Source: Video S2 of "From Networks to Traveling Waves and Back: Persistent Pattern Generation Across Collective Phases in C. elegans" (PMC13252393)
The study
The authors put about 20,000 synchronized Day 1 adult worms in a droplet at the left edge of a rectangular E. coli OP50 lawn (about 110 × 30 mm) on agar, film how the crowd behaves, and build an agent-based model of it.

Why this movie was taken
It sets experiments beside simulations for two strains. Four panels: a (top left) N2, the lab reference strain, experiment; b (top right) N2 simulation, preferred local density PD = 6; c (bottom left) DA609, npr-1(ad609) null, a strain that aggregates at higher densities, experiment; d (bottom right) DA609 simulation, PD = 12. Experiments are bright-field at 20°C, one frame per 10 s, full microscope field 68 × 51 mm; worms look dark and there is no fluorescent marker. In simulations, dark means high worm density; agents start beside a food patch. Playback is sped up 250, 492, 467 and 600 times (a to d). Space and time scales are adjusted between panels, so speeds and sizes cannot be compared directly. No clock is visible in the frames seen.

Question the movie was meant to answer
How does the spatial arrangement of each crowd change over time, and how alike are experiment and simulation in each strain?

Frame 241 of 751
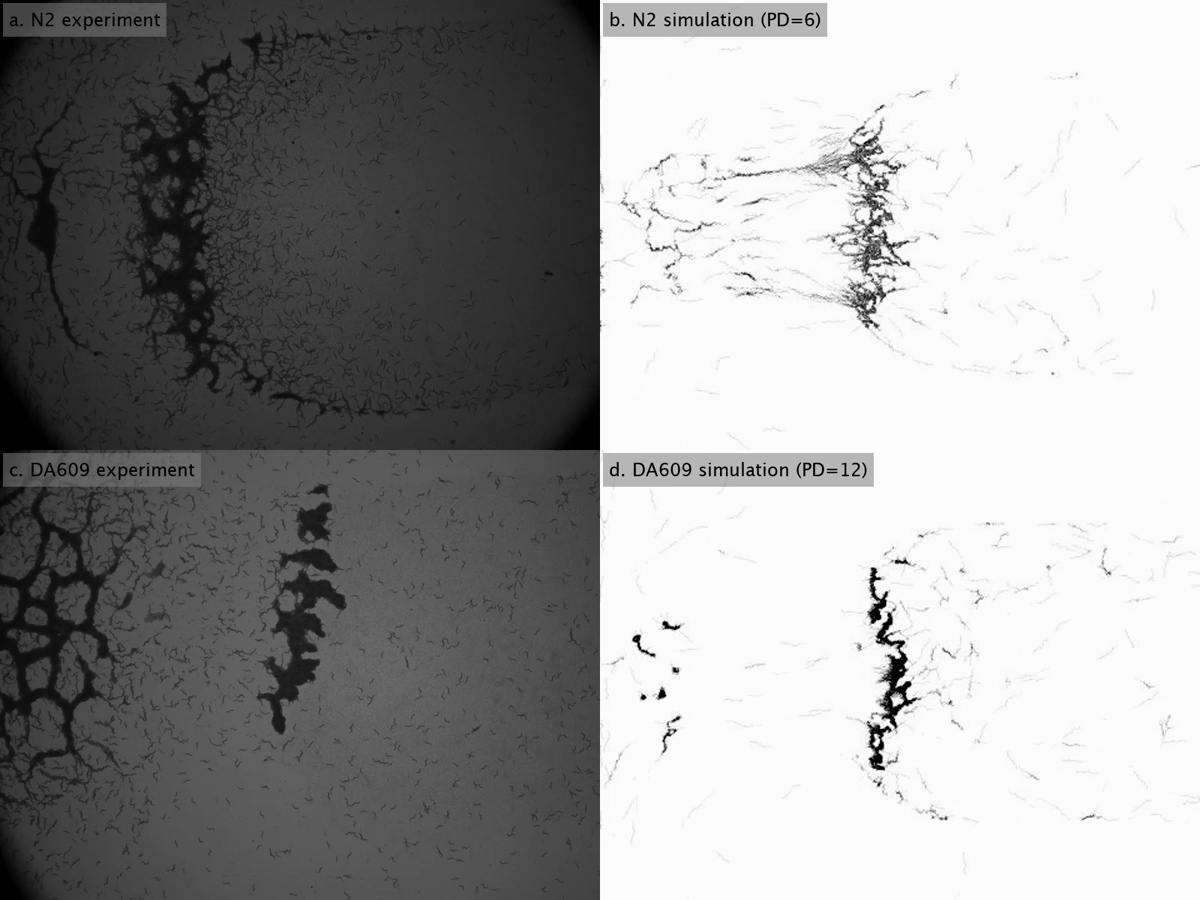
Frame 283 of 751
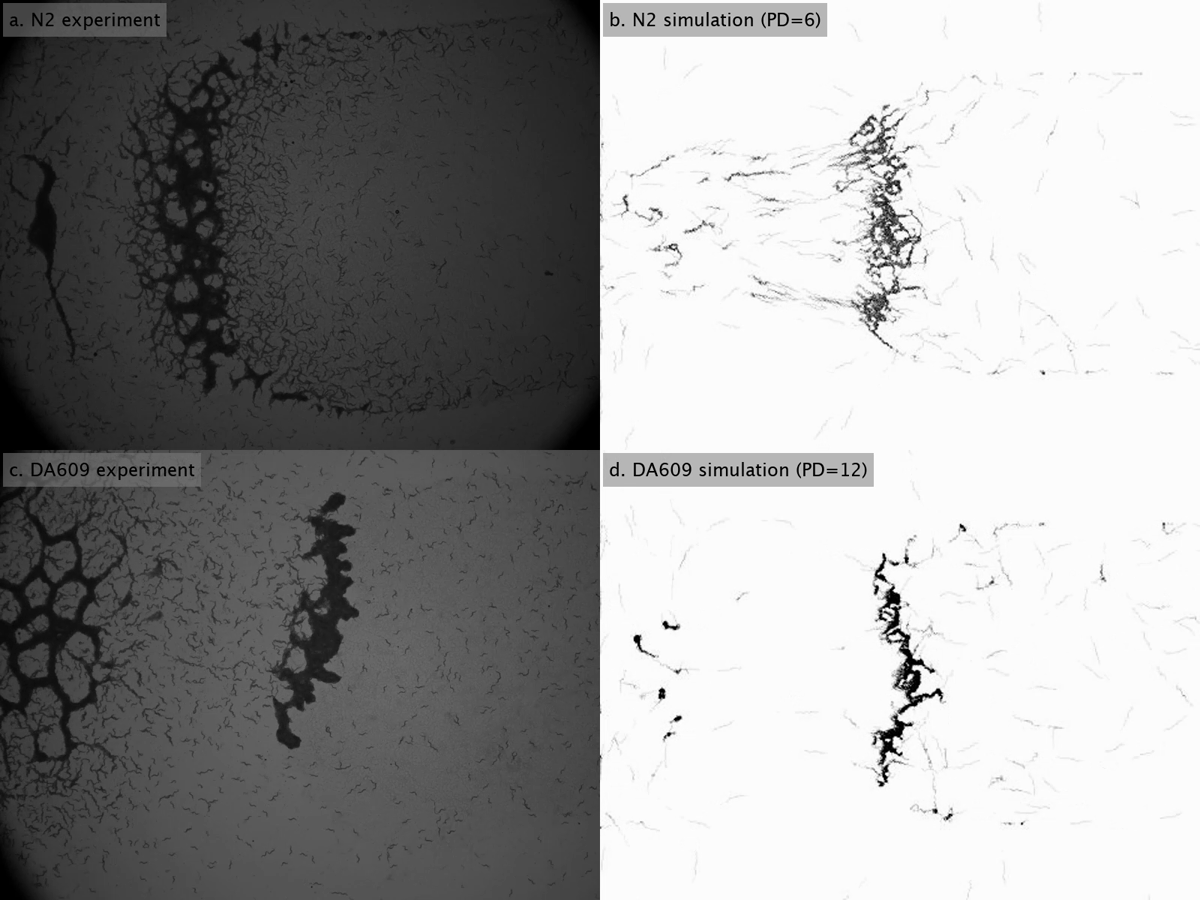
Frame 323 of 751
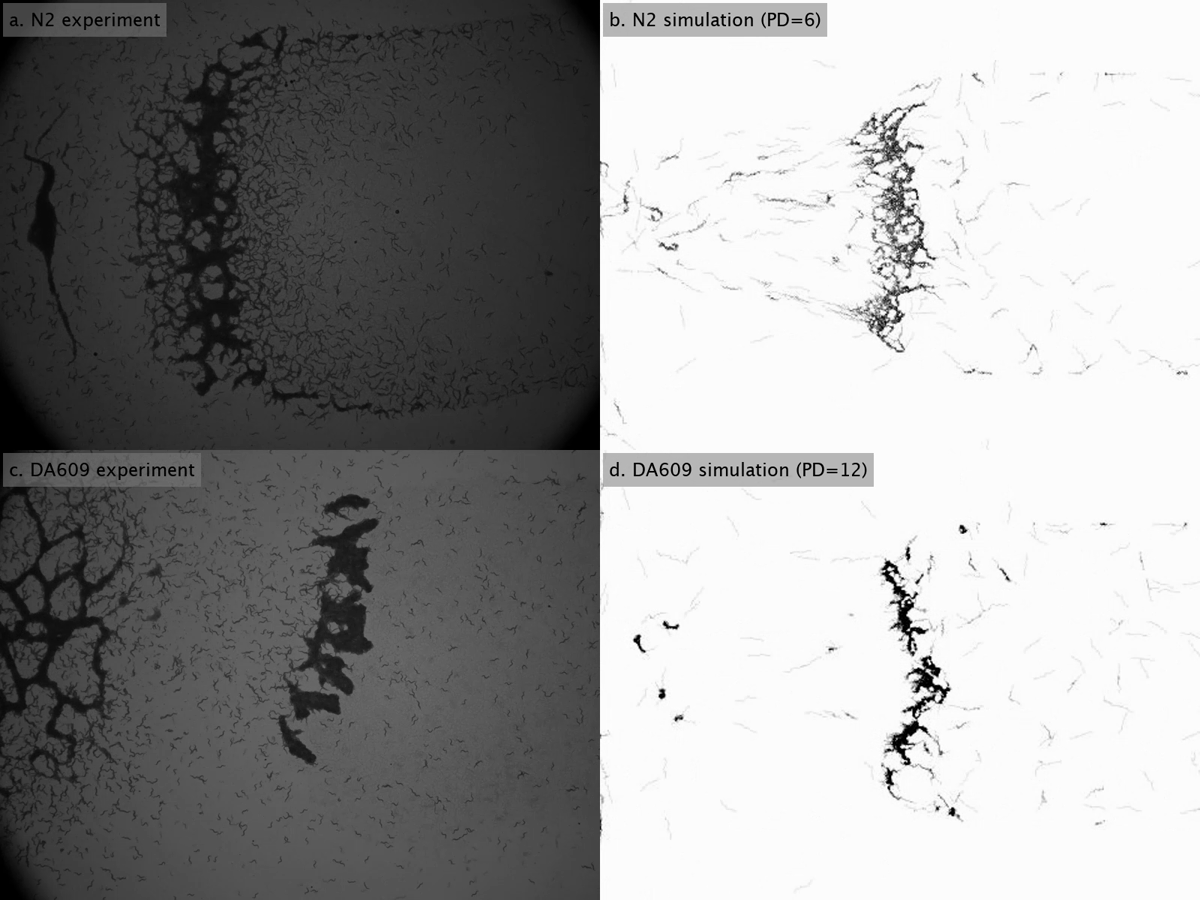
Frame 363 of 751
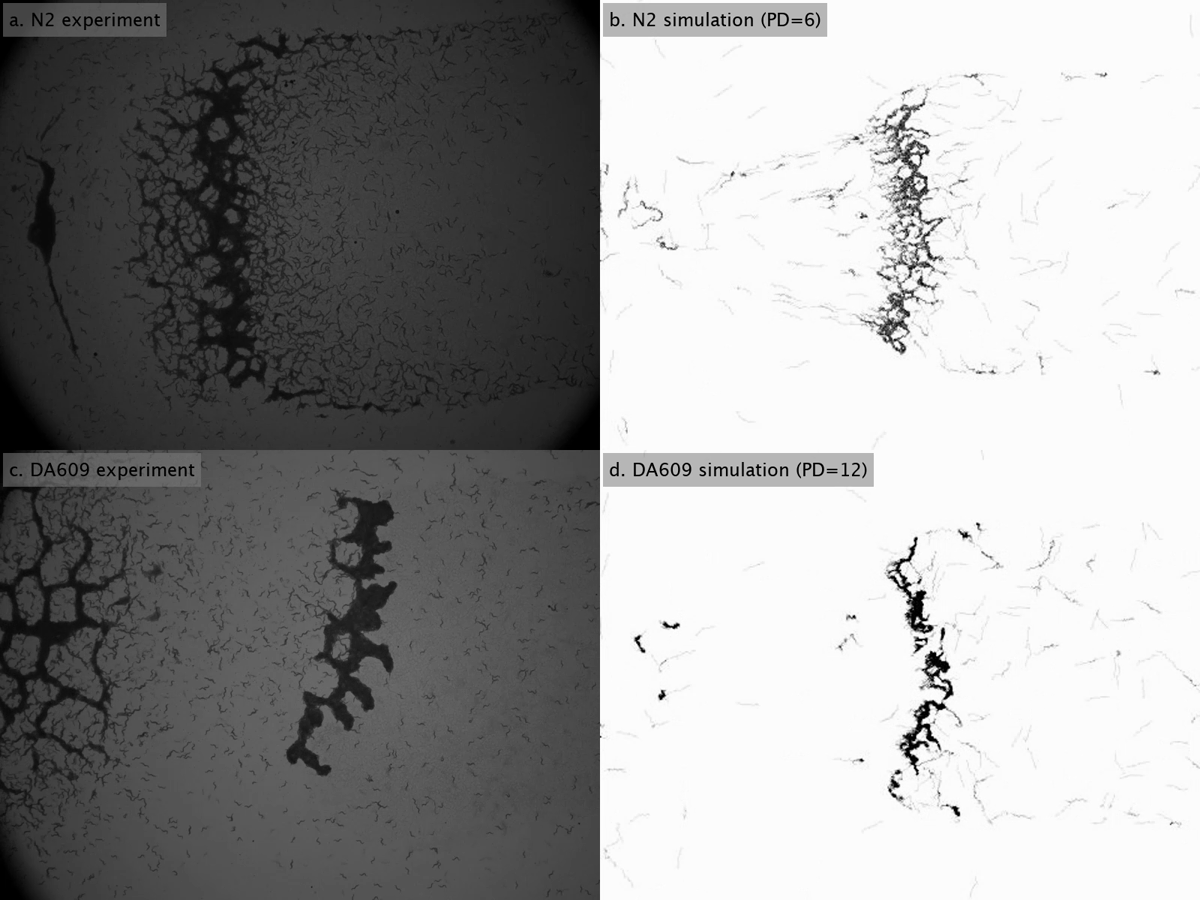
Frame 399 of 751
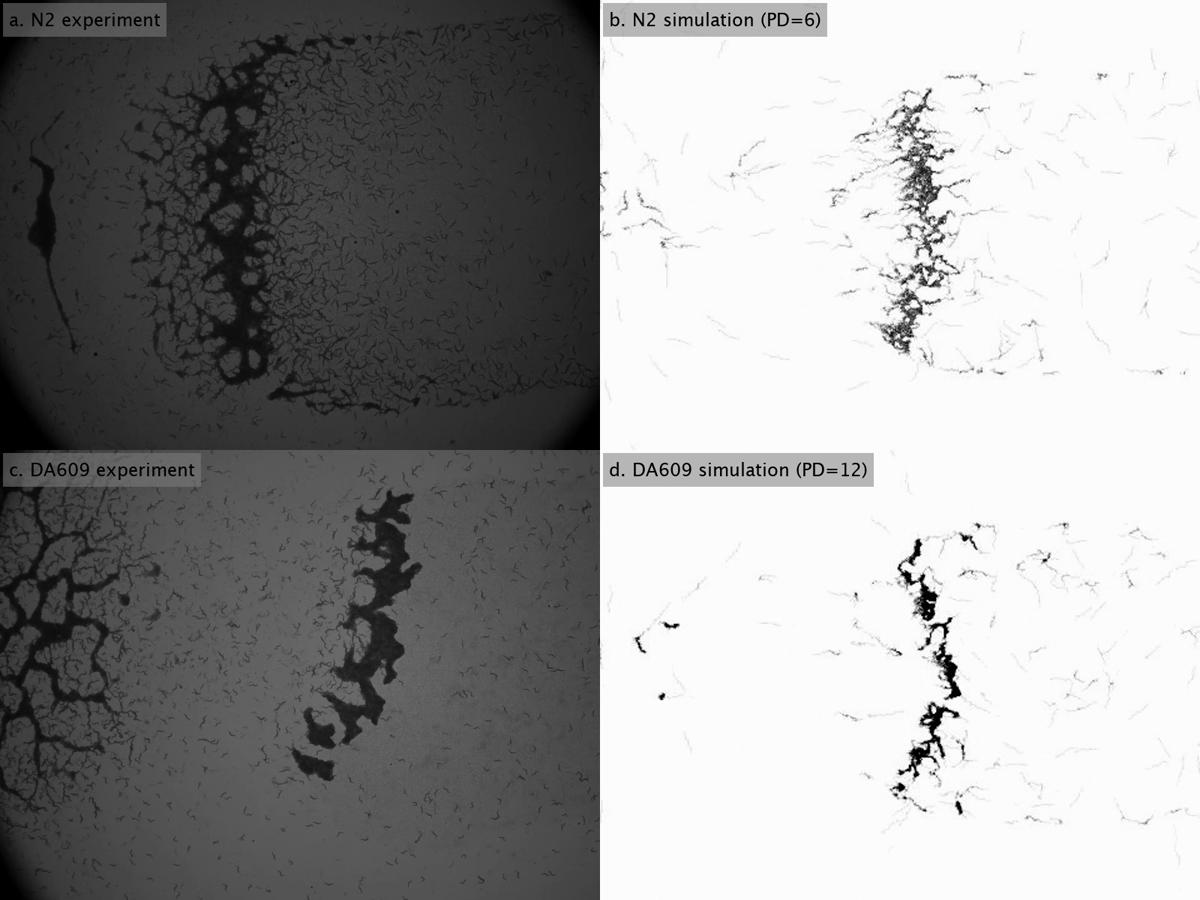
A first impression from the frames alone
Gaps in the band stay fixed on the ground while the crowd passes over them. Seen: open patches are enclosed near the leading side when forward branches or lobes join. They hold their ground, often widen, reach the rear and open into notches (N2 from about 437-473, DA609 about 473-511 and 665-713). Inference: the gaps are a memory in the substrate, such as eaten-out or avoided spots, rather than holes carried along by cohesive worms. Surface tension alone should shrink holes or carry them with the band. Earlier measurement in these notes: model gaps also stay fixed but barely widen, so something that enlarges worm gaps may be missing from the model.

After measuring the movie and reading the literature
Gaps in worm fronts mostly mark cleared ground
In three filmed worm crowds, holes in the moving feeding band stay almost still on the agar, and most of those that could be measured (114 of 121) lie where the bacterial lawn already looks cleared, although the paper calls such places unvisited.

Two limits come first. No bacterial marker exists in these movies, so 'cleared' means lawn that has become brighter, and in two of three plates smoother. And why worms leave a spot was not tested.

When a crowd of worms crosses a lawn as a dense band, the band is full of holes. The first reader said that these holes hold their ground, often widen, and may be eaten-out spots.

They do hold their ground. In 195 tracked holes on three plates, 97-99% per plate moved more like something fixed than something carried, with a slight rearward drift. A correlation that needs no hole segmentation agrees at short and middle lags for N2 and Video S1, but for DA609 it follows the band outline and goes against the claim. Widening is mixed: clear in S1 and DA609, absent in this N2 movie. Simulated holes are fixed too, and nothing here shows that the model lacks a mechanism.

The paper reports the fixed gaps already, and calls them 'encircled but unvisited'. That can be tested, because each patch of lawn can be compared with itself before the band came. At first enclosure, 166 of 188 gaps lay at least half on ground already under the dense band; 22 did not. In the 121 gaps with enough worm-free pixels, 114 had brightened past half the final change and none looked uneaten. Lawn beside the leading edge, not yet reached, had not changed, so this is not a glow from dark neighbours.

Ground that was really missed is the useful control. In DA609, spots with no dense cover and few worms kept their original brightness, and brightening rose with worm visits. Clearing therefore follows occupation there.

Some results do not fit neatly. Gap pixels with no recorded dense cover were already partly cleared, as were uncovered bays behind the front, and 11 of 13 measurable gaps with little prior cover were cleared too. Thin coverage missed by the segmentation is likely; drawing of bacteria into nearby walls, plausible from Demir et al., is not excluded at short range. DA609 gap texture did not differ from lawn ahead.

The nearest opened paper, Demir et al., has holes in dense crowds and a front-to-back food gradient; Ding et al. has clusters leaving eaten ground. What remains new is the count per gap. Other trials, with large pale holes in the composites, may differ. Fluorescent OP50 would decide.

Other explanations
1. Gaps are unvisited patches that the crowd channels around (paper's wording). Against: 166/188 mostly covered beforehand, none under 10%. For: 22/188 mostly uncovered; small missed spots exist (never strictly covered: 2% of passed ground in c, 0.8% S1, 0% a); composites of other trials show large pale holes. 0.15 as main account here.
2. Ground avoided because repellent or poor. Single worms cross gaps and most ground was occupied first; turning at edges not scored. 0.05.
3. Walls draw in bacteria by capillarity, clearing gap ground without occupation. For: uncovered gap pixels and bays are partly cleared; aggregates are known to concentrate bacteria. Against: in DA609, spots 3-6 px from dense cover end at 1.004 and farther ones near 1.00. Not excluded near walls or in N2. 0.15 as a contributor.
4. Holes carried by a cohesive band. Tracks say no, but the DA609 outline texture is co-moving. 0.03 for enclosed holes.
5. Halo, drift, repeated frames. Adjacent-lawn control 1.000; no repeated frames. 0.03.

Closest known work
PMC7202895 (Demir et al. 2020; passages opened), nearest: dense N2 and npr-1 crowds form stripes and holes by oxygen-driven phase separation; labelled bacteria are denser at the swarm's front than its back; aggregates hold bacteria by capillarity. Differs: in the passages read, holes are not followed on the ground and bacteria inside holes are not measured.
PMC6522220 (Ding, Schumacher et al. 2019; passages opened): npr-1 clusters move on with local food depletion and do not return to eaten ground. Same proposed cause, at whole-cluster scale.
PMC13252393 (source; opened): same fixed gaps, described as unvisited, lawn not measured.
PMC7224576 (locust bands; abstract only): food consumption shapes a travelling front.
Left as new: the per-gap count showing that holes inside the band mostly lie on covered, cleared ground.

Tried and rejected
Texture correlation for DA609 (co-moving outline, against the claim). Looser hole linking, only 6 DA609 tracks. Trailing worms marking former walls: weak and inconsistent, rho 0.10-0.20 in a, -0.05 to -0.07 in c. Long-range suction into walls: not seen in DA609. Model lacks gap widening: sim N2 0.78 vs N2 0.76; sim DA609 1.11 (CI 0.76-1.46, n=19) vs DA609 1.77 (CI 1.25-1.99, n=34); overlapping intervals and different scales, so undecided for DA609 and unsupported for N2. Off-lawn texture as bare-agar control: drifted from 0.008 to 0.016, not used. Literature search was small (4 queries).

